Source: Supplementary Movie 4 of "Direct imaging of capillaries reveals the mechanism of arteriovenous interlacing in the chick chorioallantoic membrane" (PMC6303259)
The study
The authors grow chicken embryos without the shell in plastic cups and image the live chorioallantoic membrane (CAM), a thin, flat extraembryonic membrane, to study how its arteries, veins and capillaries become arranged.

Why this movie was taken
It follows one field of normal, untreated CAM for 12 h, between days 7 and 8 of development, at magnification 4X. There is a single panel and no fluorescent marker, dye or fixation. Each frame is computed from a short video: sharp images are selected, aligned and combined, so that passing red blood cells trace the vessels. Grey levels are inverted: perfused vessels look bright, gaps between them dark, and vessels without flow do not show. The field holds three small arterioles and vessels interdigitating with them (the description says "arteries"; veins are probably meant). There are 7 frames; the exact interval and scale bar are not given, and no clock is printed.

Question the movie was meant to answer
How do the arterioles, the vessels between them and the surrounding capillary network change in shape, position and density over 12 h?

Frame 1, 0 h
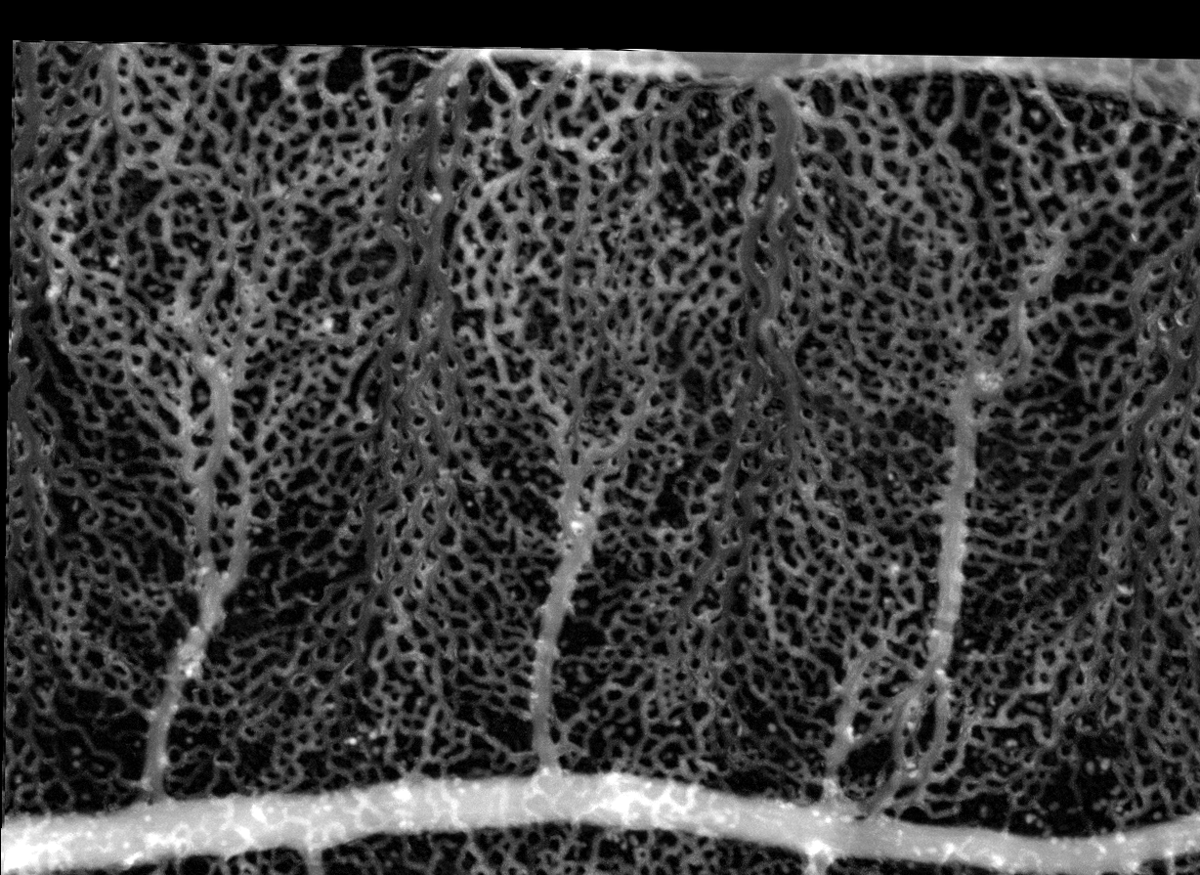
The chorioallantoic membrane is the embryo's respiratory surface. Allantoic arteries bring it oxygen-poor blood, a dense capillary sheet just beneath the shell side takes up oxygen, and veins return the blood to the embryo (PMC8669669). Here three arterioles arise from one large vessel, the feeding artery, and narrow and fan into capillaries at their tips. Between them, paler venules converge toward the opposite large vessel, probably the collecting vein. Arterial blood may absorb more light because it is less oxygenated, which would explain the stronger arteriolar signal.

At the outset the plexus is already perfused and interlaced, but its vessels differ in maturity. The arterioles are mostly distinct tubes with short lateral stubs, and the mesh beside their lower trunks is sparser than at their crowns, suggesting that blood enters the capillaries mainly further out. The right arteriole still has several looping channels at its base. The venule between the middle and right arterioles already joins the collecting vein through a smooth stem, but further out both venules are braids of parallel channels pierced by small gaps, as if capillaries were fusing into veins. Such fusion by loss of tissue islands has been described in this membrane (PMC8669669).

Following this untreated field for 12 h will test whether the arterioles extend, whether venules consolidate between them, and how the mesh density adjusts.

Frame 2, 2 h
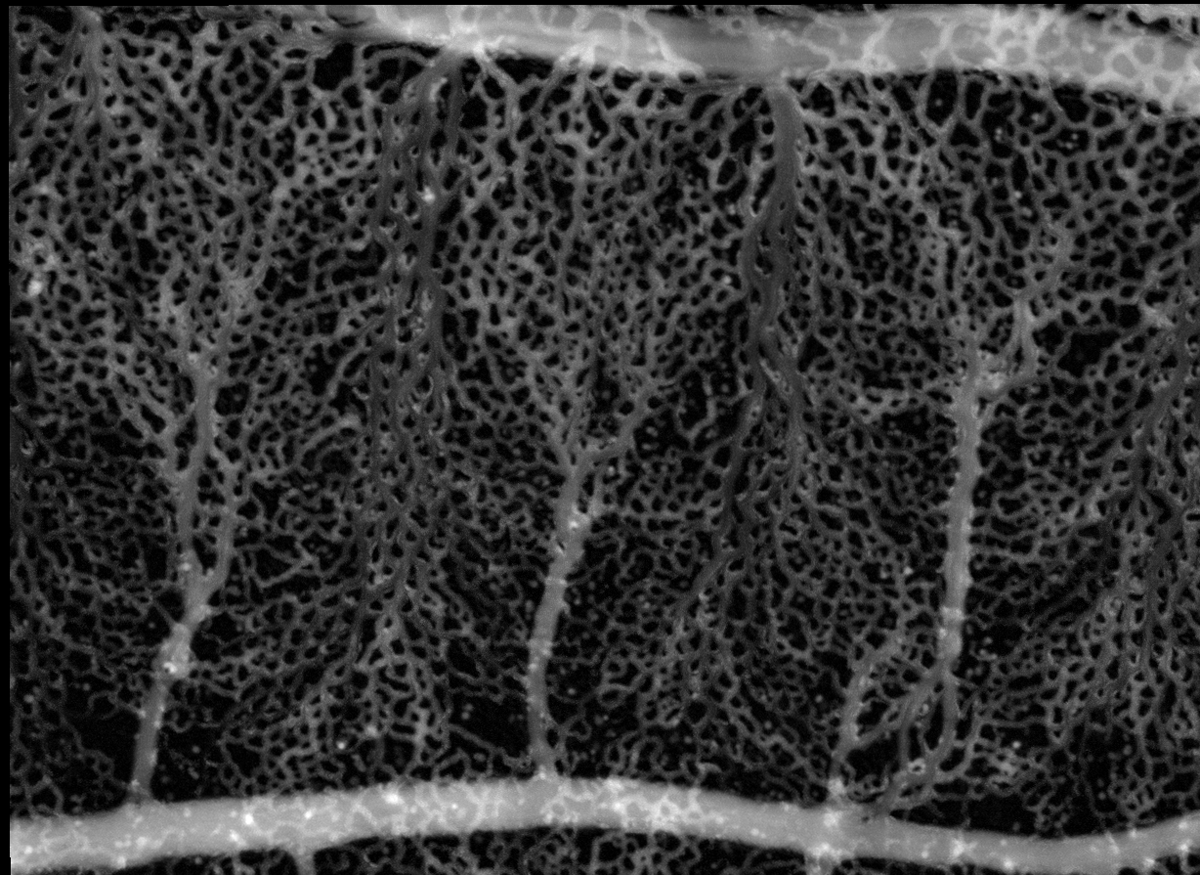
The arteriolar tree holds its layout while the capillary mesh around it thins. All three arterioles keep their origins and main forks, with no extension in 2 h, and the right one keeps its looping base. Their slight separation comes from the membrane itself spreading, by about 3% across the arterioles. Signal has fallen by about a fifth over the whole plexus, crowns included, so much of the apparent thinning is general. Beyond that, several small meshes beside the lower left and middle trunks have given way to wider unperfused spaces crossed by a few thin capillaries. These connections have probably lost flow. Because only moving red cells reveal a vessel, closed but still present capillaries would look the same. Such thinning would limit short-circuiting from the arteriolar trunk straight to the neighbouring venule, steering blood toward the tips.

The venules keep their braided form, with as many small gaps in their channels as before, so they have not visibly consolidated. Their far ends still fan into dense capillaries between the arterioles. The collecting vessel, now better in view, is as bright as the feeding artery, so calibre as well as oxygenation probably sets the signal.

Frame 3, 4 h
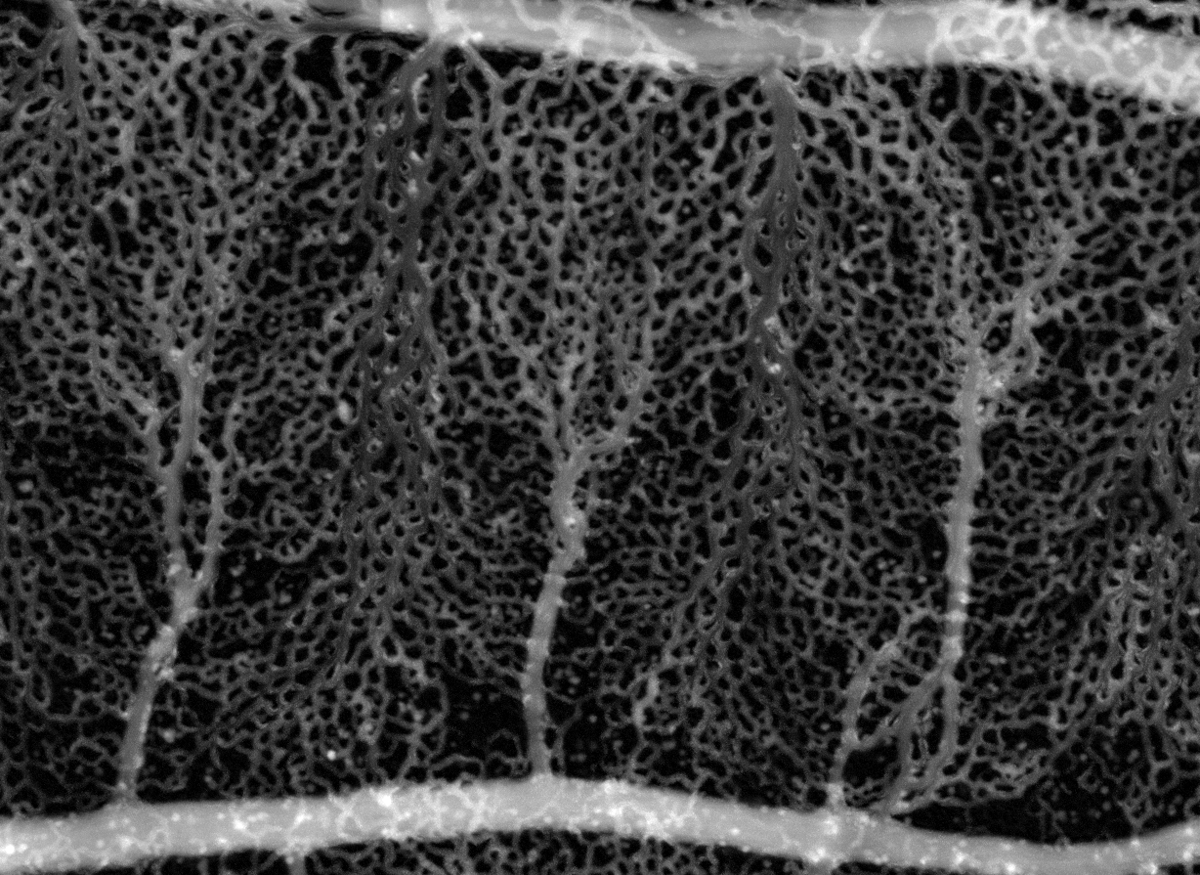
The left arteriole is refining its branches rather than lengthening. Its right daughter, which merged into a mesh at 2 h, is now a distinct tube, separated from the main stem by enlarged gaps. The stem's tip stays fixed relative to the surrounding tissue. Probably flow has enlarged one capillary path while its cross-links lost perfusion, so an arteriole can form from existing capillaries without sprouting.

The capillaries beside this arteriole's lower trunk carry visible flow again on both sides, across the spaces that had emptied at 2 h. Their return within 2 h points to temporary loss of flow in capillaries that were still there, rather than to pruning. Other places change the opposite way: the mesh between this arteriole's crown and the neighbouring venule has faded, and a wider gap has opened just beyond the arteriole's fork. Perfusion is therefore shifting from patch to patch.

The venules remain braids, with many small gaps inside their channels. These could be tissue pillars, as in intussusceptive remodelling, or spaces left by incomplete capillary fusion. The right arteriole keeps its basal loops.

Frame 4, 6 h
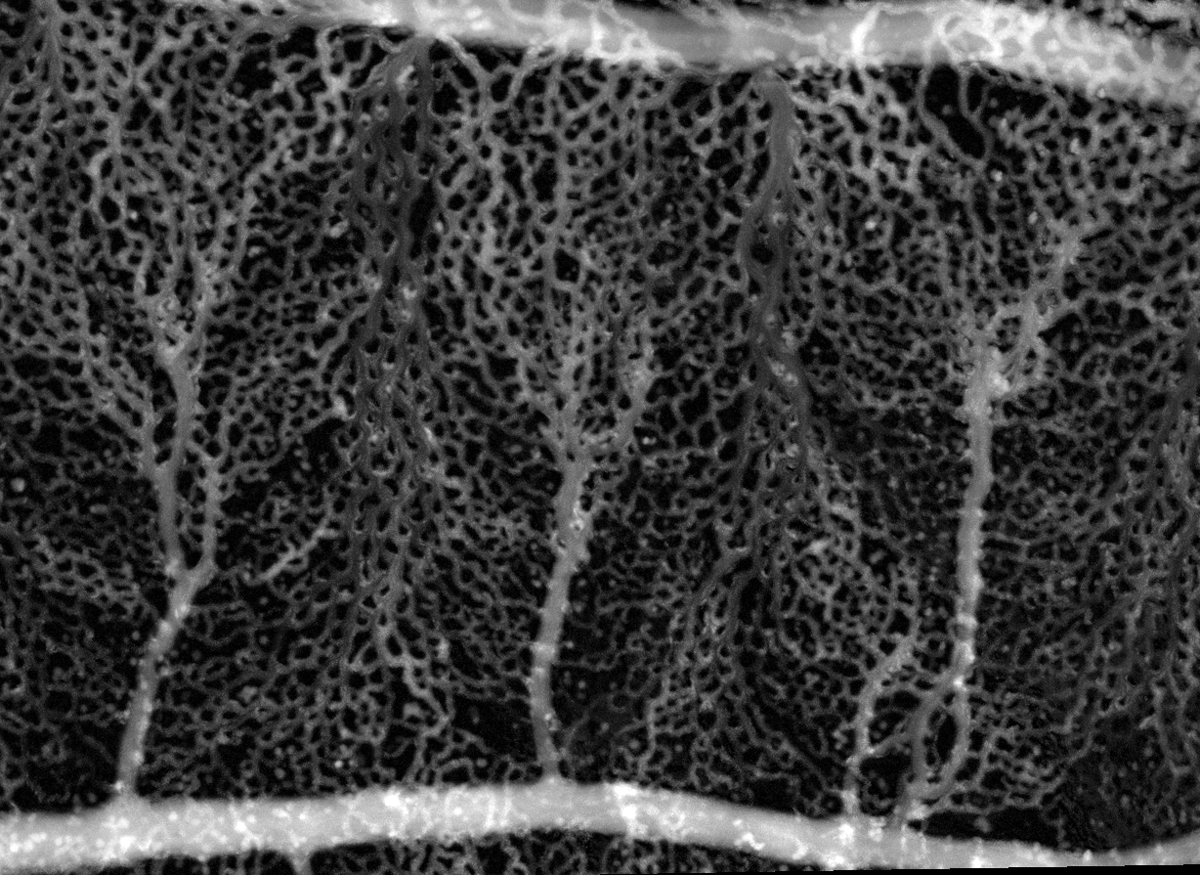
The right arteriole is simplifying its root. At 4 h its two basal legs were joined by fine cross-channels; most of these have now lost flow, leaving two smoother legs around one clear oval space. The arteriole has thus kept its large parallel paths and dropped the weak links between them, as expected if low flow favours closure. The separate side root beside it persists, still tied to the legs by a thin bridge, and supplies a well-perfused patch of capillaries.

The left arteriole also becomes more regular: the swollen knot on its trunk just below the fork has resolved into a smooth tube about two-thirds as wide.

Beside the right trunk, the mesh toward the venule that separates it from the middle arteriole has faded further, though closed and regressed capillaries still look alike. The arterioles have not lengthened relative to the tissue; since 0 h the field has spread about 7% across them and 3 to 4% along them.

Both venules keep their earlier form: the one beside the right arteriole has its smooth stem and a braid further out with as many gaps as at 4 h, and the left venule remains braided.

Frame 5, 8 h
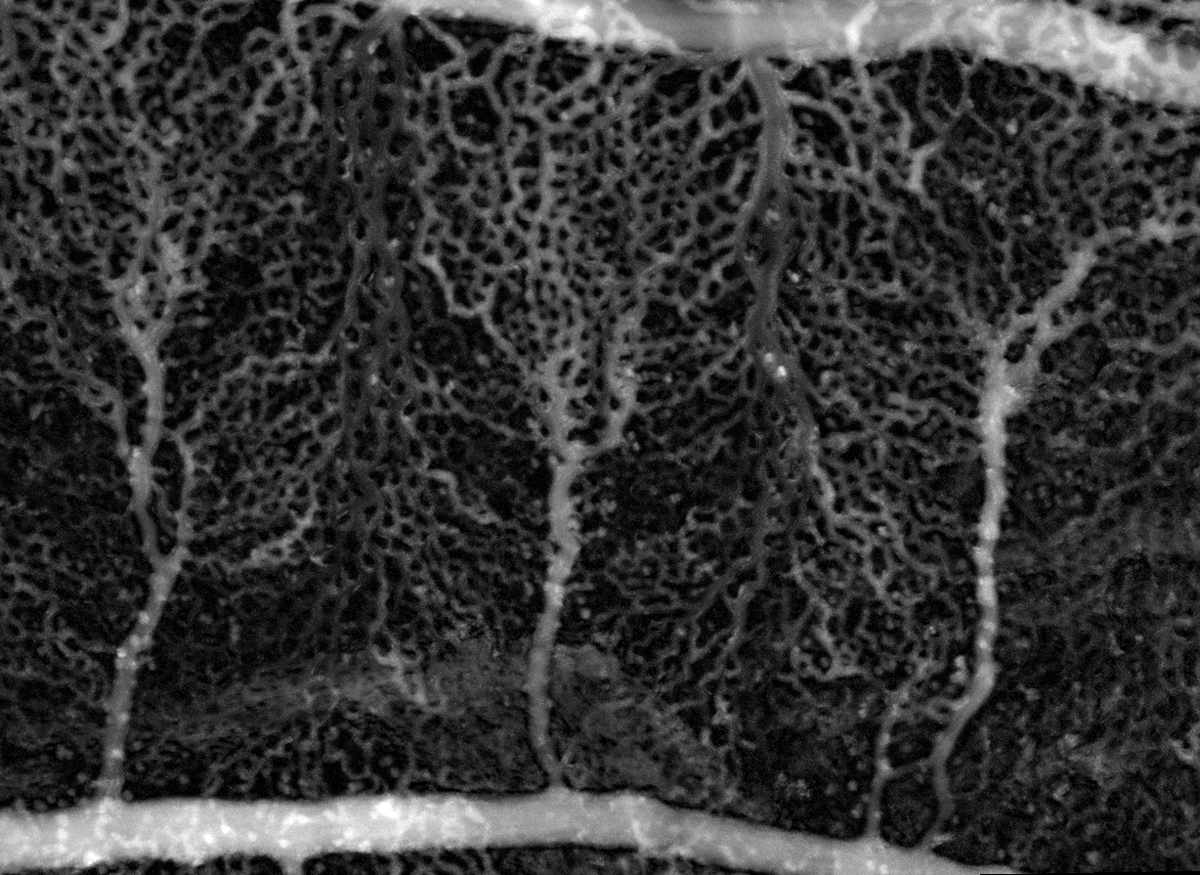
The right arteriole has resolved its root into a single main path. Of the two legs that enclosed an oval space at 6 h, the outer one no longer carries visible flow, and the inner leg now curves smoothly into the trunk. Flow probably shifted to one leg, starving the other. The slender side root and its bridge persist. The trunk above has narrowed, and at the crown the outer branch is thicker and runs on as a bright path into former mesh, probably by enlargement of existing capillaries.

The left arteriole is choosing a path too. Its right daughter has thinned by about a third while its partner hardly changes, and beyond the old crown a central capillary path now stands out from the mesh, in line with the stem. This could be the first step of extending the arteriole.

The membrane spreads more than in any earlier interval, about 5% across and 4% along the arterioles.

The venules keep their positions and remain braided beyond their stems. Capillary perfusion has fallen beside the left arteriole and outside the right one. Near the feeding artery, haze hides part of the mesh, so loss there is uncertain, and closure still cannot be told from regression.

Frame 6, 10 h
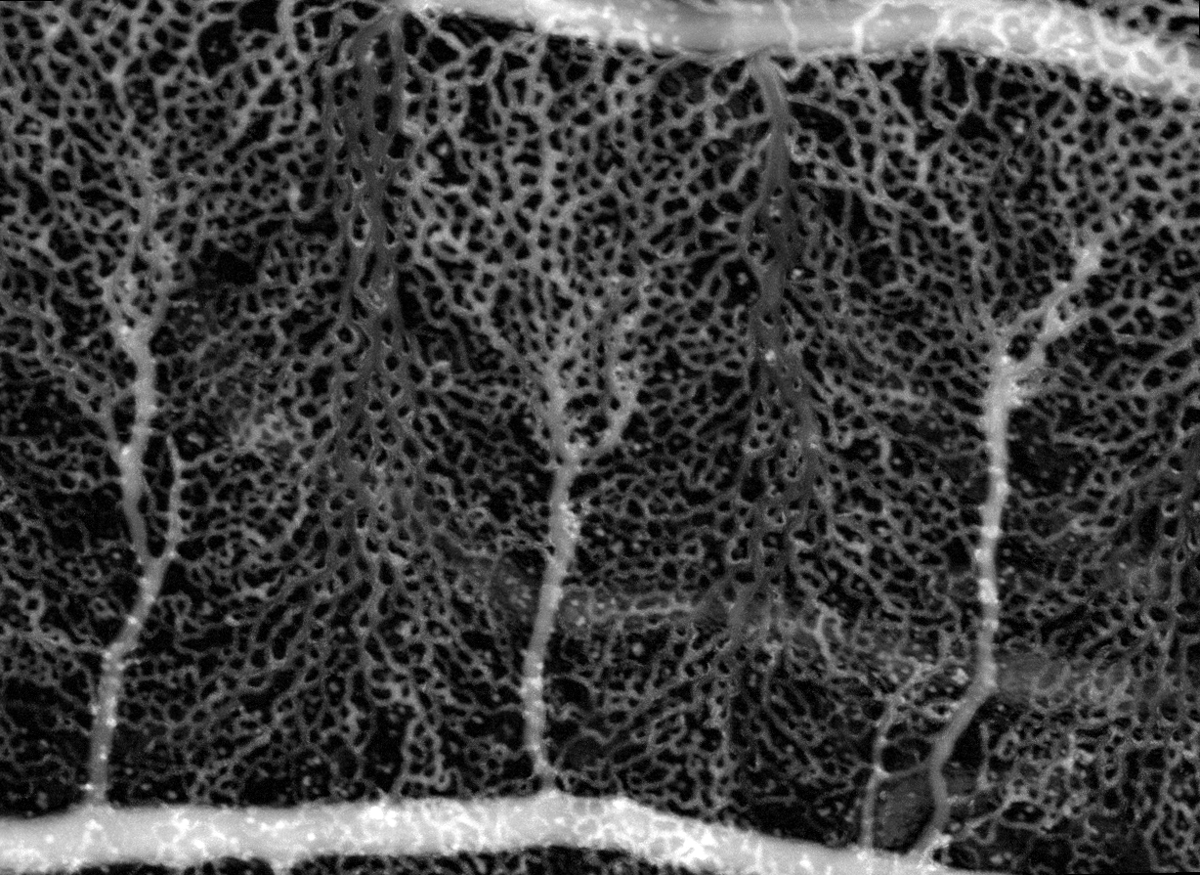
The capillary plexus now carries visible flow almost throughout, including much of the zone beside the lower trunks that looked empty at 8 h. So many meshes returning within 2 h more likely reflects reperfusion of existing capillaries than new growth, and less haze with stronger contrast adds to it. The gain is greatest beside the lower right trunk and along the middle one, where perfusion exceeds its level at 0 h. Most of the earlier loss was therefore reversible or simply undetected. The outer side of the left arteriole, level with its daughters, recovers less.

The right arteriole's single root persists. A short channel where its starved leg ran fills again, without visibly rejoining the trunk, so part of that leg may survive as a capillary. The outer crown branch is still thick but gives way to mesh sooner, so the path beyond its tip at 8 h was not sustained. The left arteriole keeps the central path beyond its old crown, though it is still a chain of channels with gaps.

The venules again show their full drainage: the left one's lower end spreads into elongated, converging channels that reach almost to the feeding artery, much as before the haze. It collects blood as an oriented capillary mesh rather than a fused tube.

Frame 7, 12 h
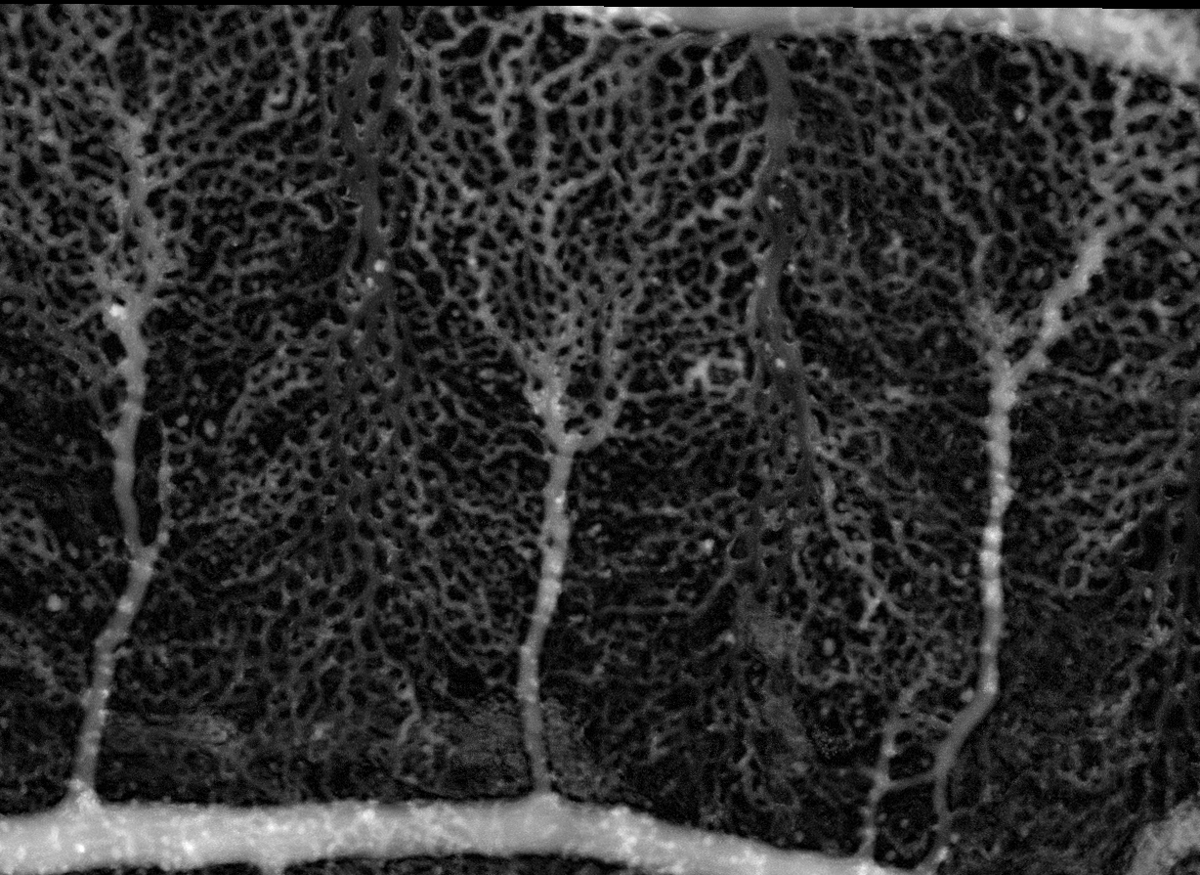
The left arteriole has extended by turning capillaries into a conducting vessel. The central path beyond its old crown, a chain of channels at 10 h, is now an almost continuous thick tube in line with the trunk. Allowing for the spread of the tissue, its main axis reaches about a third further from the feeding artery than at 0 h, when it divided at the crown. Its slender right daughter is fainter and beaded, so it may be losing flow.

The right arteriole has merged its crown path. The outer branch, split around small gaps at 10 h, is now one smooth, thicker tube, but its tip stands at nearly the same place in the tissue. This is consolidation more than extension. The middle arteriole has not clearly lengthened.

Capillary perfusion has dropped again, most clearly between the middle and right arterioles and outside the right trunk, and the left arteriole's outer side is still sparse. Signal is about a quarter weaker throughout and haze lies near the feeding artery, which exaggerates this, yet the crowns stay densely meshed, suggesting that arterioles deliver mainly at their tips.

The left venule gathers into a clearer main channel near the collecting vein, yet the venules' far ends remain braided. Over 12 h the interlaced layout persisted while its vessels were remodelled locally.

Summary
The chick CAM takes up oxygen by passing arterial blood through a thin capillary sheet that venules drain. The interlaced layout of three arterioles with venules between them was present at 0 h and persisted; the authors label these vessels as arteries and veins in a companion movie of the same field. Remodelling was local. Capillary perfusion beside the lower arteriolar trunks fell at 2 h, partly returned at 4 h, fell at 8 h, returned widely at 10 h and fell again by 12 h, with haze and whole-field signal changes contributing. The left arteriole's right daughter became a distinct tube by 4 h, but thinned from 8 h. From 8 h a central capillary path beyond the left crown enlarged, and by 12 h it extended this arteriole. The right arteriole had looping roots at 0 h, two main legs at 6 h and one by 8 h, besides a slender side root; its trunk narrowed and its outer crown branch became a smooth, thick tube. Venules changed least: the right one had a smooth stem from the start, the left one gathered into a clearer channel by 12 h, and both stayed braided further out.

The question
The movie answers partly. Arterioles change shape by simplifying parallel paths (right root, 0, 6 and 8 h) and by enlarging existing ones (right crown, 10 and 12 h). One of them clearly lengthens: allowing for tissue spread, the left axis reaches about a third further at 12 h than at 0 h, through former mesh. They keep their relative positions, while origins and forks move apart as the field expands. Venules keep their places and their braided far ends. Capillary density is answered least well: mesh is repeatedly sparser beside lower trunks and dense at crowns, but the recoveries at 4 and 10 h show that lost signal need not be lost vessels. One untreated field cannot establish that flow causes these changes.

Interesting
1. The field expands about 16% across and 12% along the arterioles between 0 and 12 h, most between 6 and 8 h. Unequal expansion, with unchanged feeding-artery and capillary widths, argues against a magnification change. Tissue growth thus lengthens vessels, but explains only part of the left arteriole's advance. Fairly sure. Test: track surface beads and dividing cells at calibrated scale.

2. The right arteriole loses one of two similar root legs between 6 and 8 h, and its trunk becomes about 30% narrower over 12 h. Small flow differences may grow until one path wins. The narrowing could be constriction, or rounding as the trunk separates from the capillary layer; in the study's Movie 2 a delaminated vessel is narrower than its flat part. Confident about the changes, less about causes. Test: measure red cell speed in both legs and image depth.

3. Capillaries beside the trunks lose and regain perfusion within hours. They may be a reserve that opens with pressure or oxygen demand, before any permanent pruning. Low confidence in the cause, given haze and signal changes. Test: label endothelium and plasma together at shorter intervals while varying oxygen.

